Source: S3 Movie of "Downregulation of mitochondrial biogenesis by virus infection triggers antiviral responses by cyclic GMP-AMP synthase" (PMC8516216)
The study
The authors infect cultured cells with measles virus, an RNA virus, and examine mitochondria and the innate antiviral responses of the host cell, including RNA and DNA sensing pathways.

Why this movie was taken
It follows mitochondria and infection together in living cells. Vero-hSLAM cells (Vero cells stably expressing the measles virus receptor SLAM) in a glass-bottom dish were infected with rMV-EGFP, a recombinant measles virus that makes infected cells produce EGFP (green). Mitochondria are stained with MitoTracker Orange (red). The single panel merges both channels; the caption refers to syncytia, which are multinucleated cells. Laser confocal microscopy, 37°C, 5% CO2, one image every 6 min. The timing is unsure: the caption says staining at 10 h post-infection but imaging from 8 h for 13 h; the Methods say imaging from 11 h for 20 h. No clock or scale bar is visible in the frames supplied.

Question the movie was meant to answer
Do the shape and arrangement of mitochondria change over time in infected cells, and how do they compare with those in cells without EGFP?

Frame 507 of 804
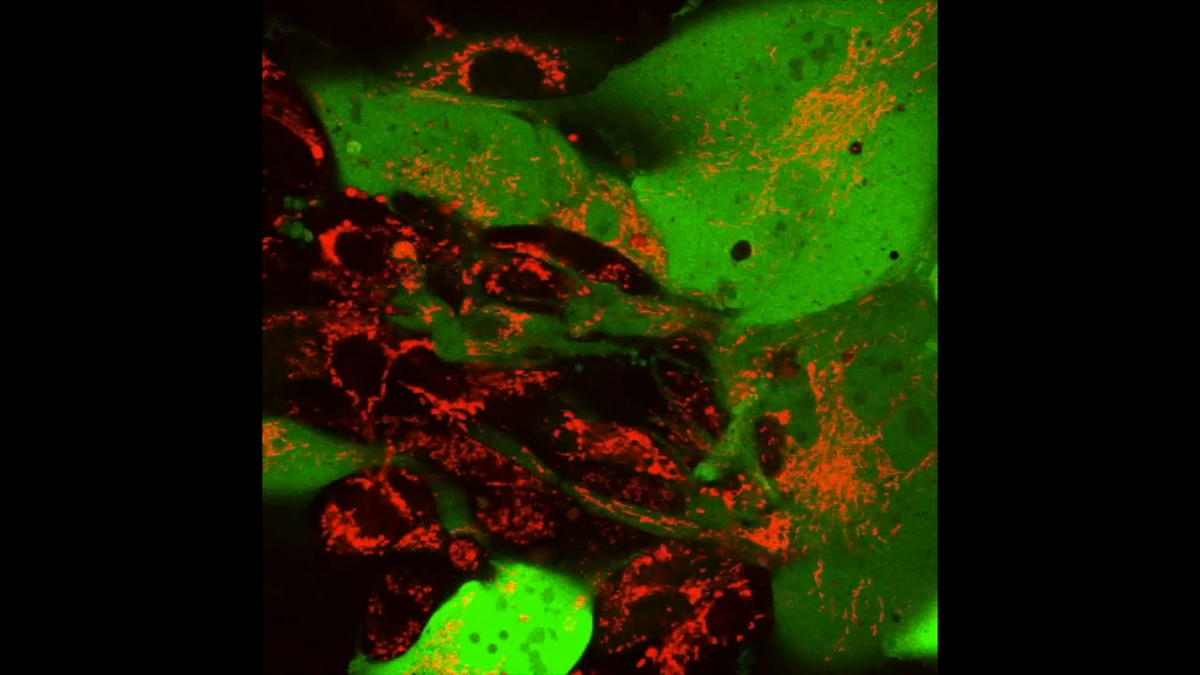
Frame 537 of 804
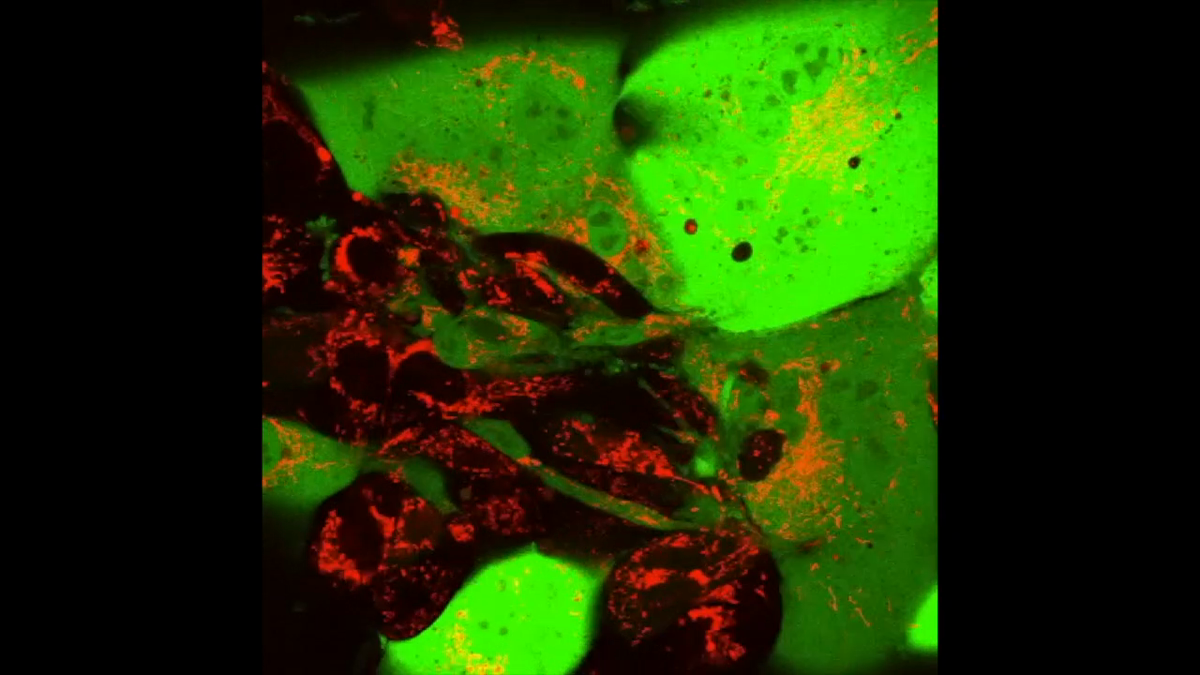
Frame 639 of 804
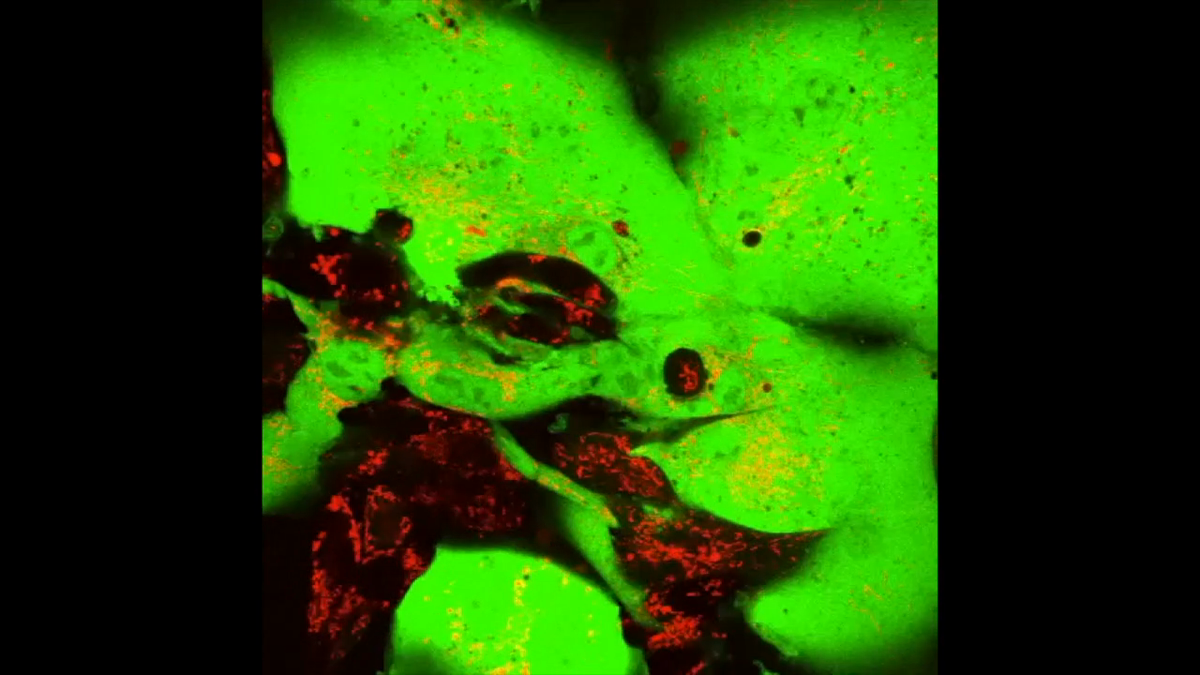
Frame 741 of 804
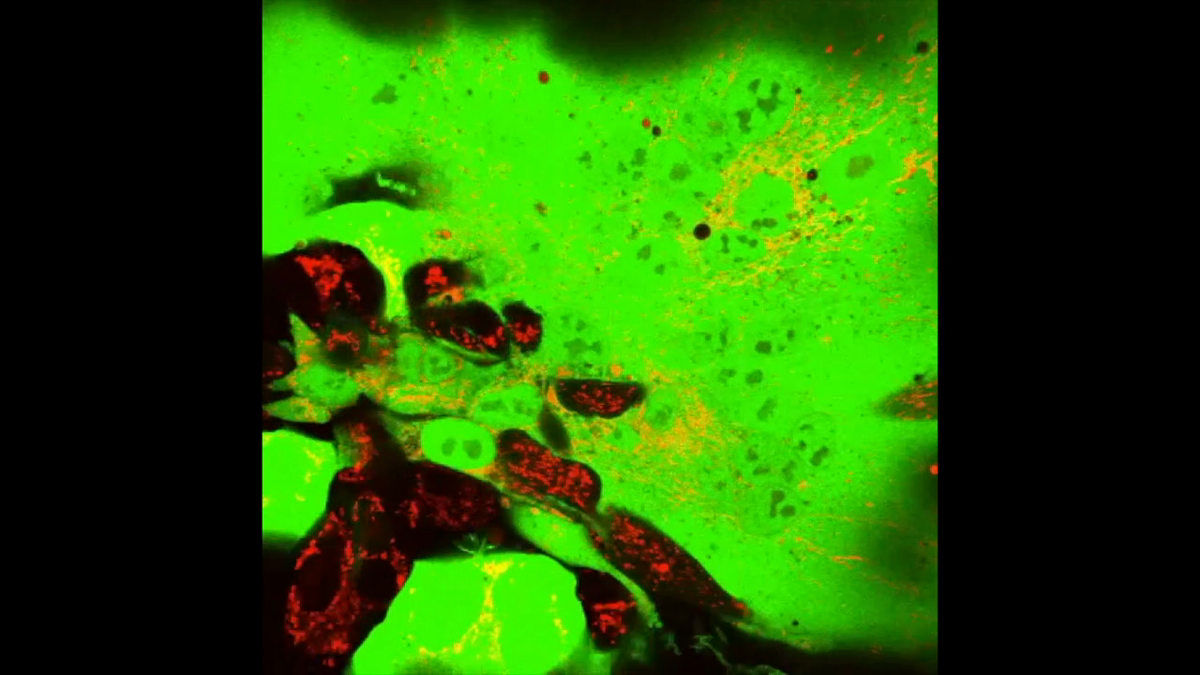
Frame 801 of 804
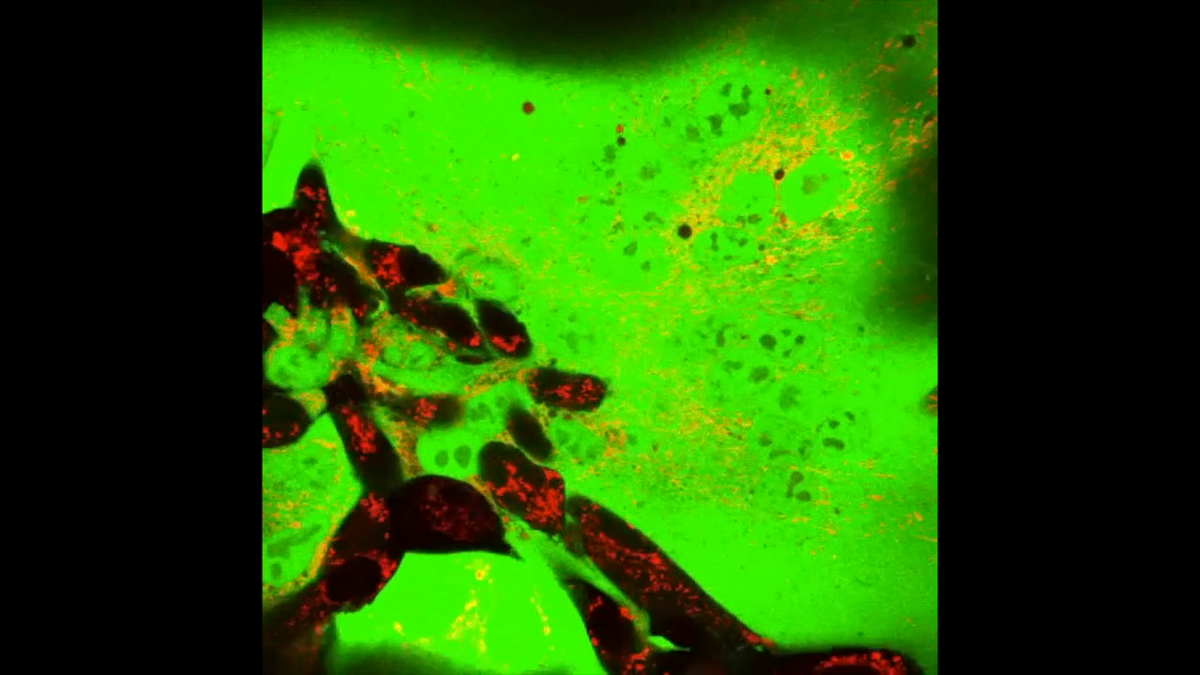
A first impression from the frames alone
EGFP-negative cells become enclosed and nested in the syncytium, like cell-in-cell structures. Seen: from about 526, round EGFP-negative profiles with labelled mitochondria sit inside the EGFP-filled pool, and at least one stays sharply bounded until 801. At 618-663 the wedged group shows alternating EGFP-negative and EGFP-filled crescents, one within another. Known: cells can be internalized alive (entosis), and fusion should remove such borders in SLAM-bearing cells. Inference: the advancing syncytium may surround or internalize cells it fails to fuse with, giving an enclosed fate distinct from resistance at the margin. In one plane, folds or a cell lying above or below could look the same.

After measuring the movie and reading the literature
One unfused cell walled off in measles syncytium
In one movie, one cell profile without viral green fluorescence stays surrounded for about five hours within a single focal slice of a giant measles-fused cell, but whether it was swallowed or merely lies in a pocket is untested.

The test that would decide this finding, a z-stack with a membrane or impermeant dye, cannot be run on a single-plane movie, and the other two movies are the separate channels of the same field. Everything below is about one field and one plane.

Measles syncytia grow by fusing with neighbours, so a neighbour that stays separate while surrounded would be unusual. The first reader proposed enclosed and nested cells. Of four EGFP-negative islands I followed in the pool, one lasts. It appears at frame 507 and is followed to 801, 50 time points or about 294 min. It is visible in the EGFP-only movie. In 44 of 46 time points from 531, the weakest in-plane barrier to outside dark territory was 0.50-0.86 of pool EGFP. Its core fell to 10-13% of the pool from 633 and did not fill. For comparison, an EGFP-negative site beside the same pool rose from about 6% to 77% of pool EGFP between 405 and 465, by fusion or overrunning. Mitochondrial signal persists and the surface blebs.

Several results speak against enclosure as a general fate. The other three islands vanish or merge, one falling from 1219 to 178 px2 in one time point. The barrier near 0.5 at some times allows an unresolved gap, and most other dark spots are better sealed. The core is brighter than margin EGFP-negative cells (21-30 against 5-14). The 'nested' group is cells lying side by side with green slivers; it is an island at 633-663 but joined to outside dark territory at 711 and 801.

The mechanism is untested. No frame shows a border closing round the lasting profile. It emerges as a blurred patch inside green cytoplasm, then sharpens and enlarges about fourfold. I favour an unfused cell held in a pocket or gap and moving into the optical section. Its sharp walls after 561 fit internalization equally well, and a small focus change near 501-513 is possible. The shrinkage described for entotic inner cells is not seen. EGFP-negative does not prove uninfected or fusion-resistant.

The source paper does not discuss this in the passages, Fig 1 or reviewer replies examined. The nearest work opened is a review reporting lymphocyte ingestion by spike-induced syncytia. What remains new is one in-plane case in measles: a lead, not a demonstrated cell fate.

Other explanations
(1) True internalization by the syncytium (about 18%). For: sharp, blebbing, EGFP-excluding body with mitochondria, carried along with the surrounding mitochondria. Against: no ingression seen, no visible vacuolar halo, it enlarges and elongates whereas described entotic inner cells shrink, 3 of 4 companions are transient. Needs z-stack, membrane and impermeant dye: not available.
(2) Cross-sections of processes of neighbouring EGFP-negative cells (counted with the best explanation; likely for the lower profile, whose remnant lies at the tip of a dark wedge at 573-585).
(3) Dying fragment or debris (about 10%). For: small at first, blebs. Against: mitochondrial signal persists to 801 and area grows. No nucleus or viability dye, so not excluded.
(4) Vacuole or nucleus (about 2%). Against: textured mitochondria inside; small round dark spots lack them.
(5) Display artefact: not supported; the hole is in the EGFP-only movie and before the pool saturates. Saturation late in the movie makes barrier ratios approximate.

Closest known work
Nearest opened: PMC10531702, a review stating that SARS-CoV-2 spike-induced syncytia ingest lymphocytes, with cell-in-cell formation, citing Zhang et al. 2021, Cell Death Differ (primary paper not found, not read). Same: an unfused cell inside a viral syncytium. Different: other virus, lymphocytes ingested; here a neighbouring Vero-hSLAM cell, enclosure unproven. What is left as new: one in-plane enclosed, EGFP-negative neighbour in a measles syncytium, n = 1.
PMC5624876 (opened): entosis in adherent A431/MCF7, enclosure checked by SEM; inner cell rounds, shrinks, is degraded in 9 of 13 and exits in 4 of 13. Different: no virus or syncytium; our profile enlarges.
PMC11223399 (opened at keywords): no cell-in-cell passage found.
PMC5505699 (not opened; abstract): mitosis-driven entosis in adherent cells.
PMC6723339 (not opened; abstract): BST2 reduces measles syncytium expansion.
PMC11426520 (not opened; abstract): measles/Nipah syncytia and mtDNA.
Nine searches found no report of Vero/SLAM cells enclosed in measles syncytia; limited to openly licensed titles and abstracts.

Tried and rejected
A pool-texture measure of focus shift was discarded: its region contained a bright cell leaving the field. Absolute-threshold segmentation lost the profile after 687 through its x-limit; tracking was redone with a local threshold, which itself lost 591 and 621 and followed the lower profile until 525. The fixed-ROI filling curve cannot separate fusion from green cytoplasm sliding over the site. S1/S2 as repeats: rejected, same field. Concentric nesting: rejected after viewing at 1-2 time-point spacing.

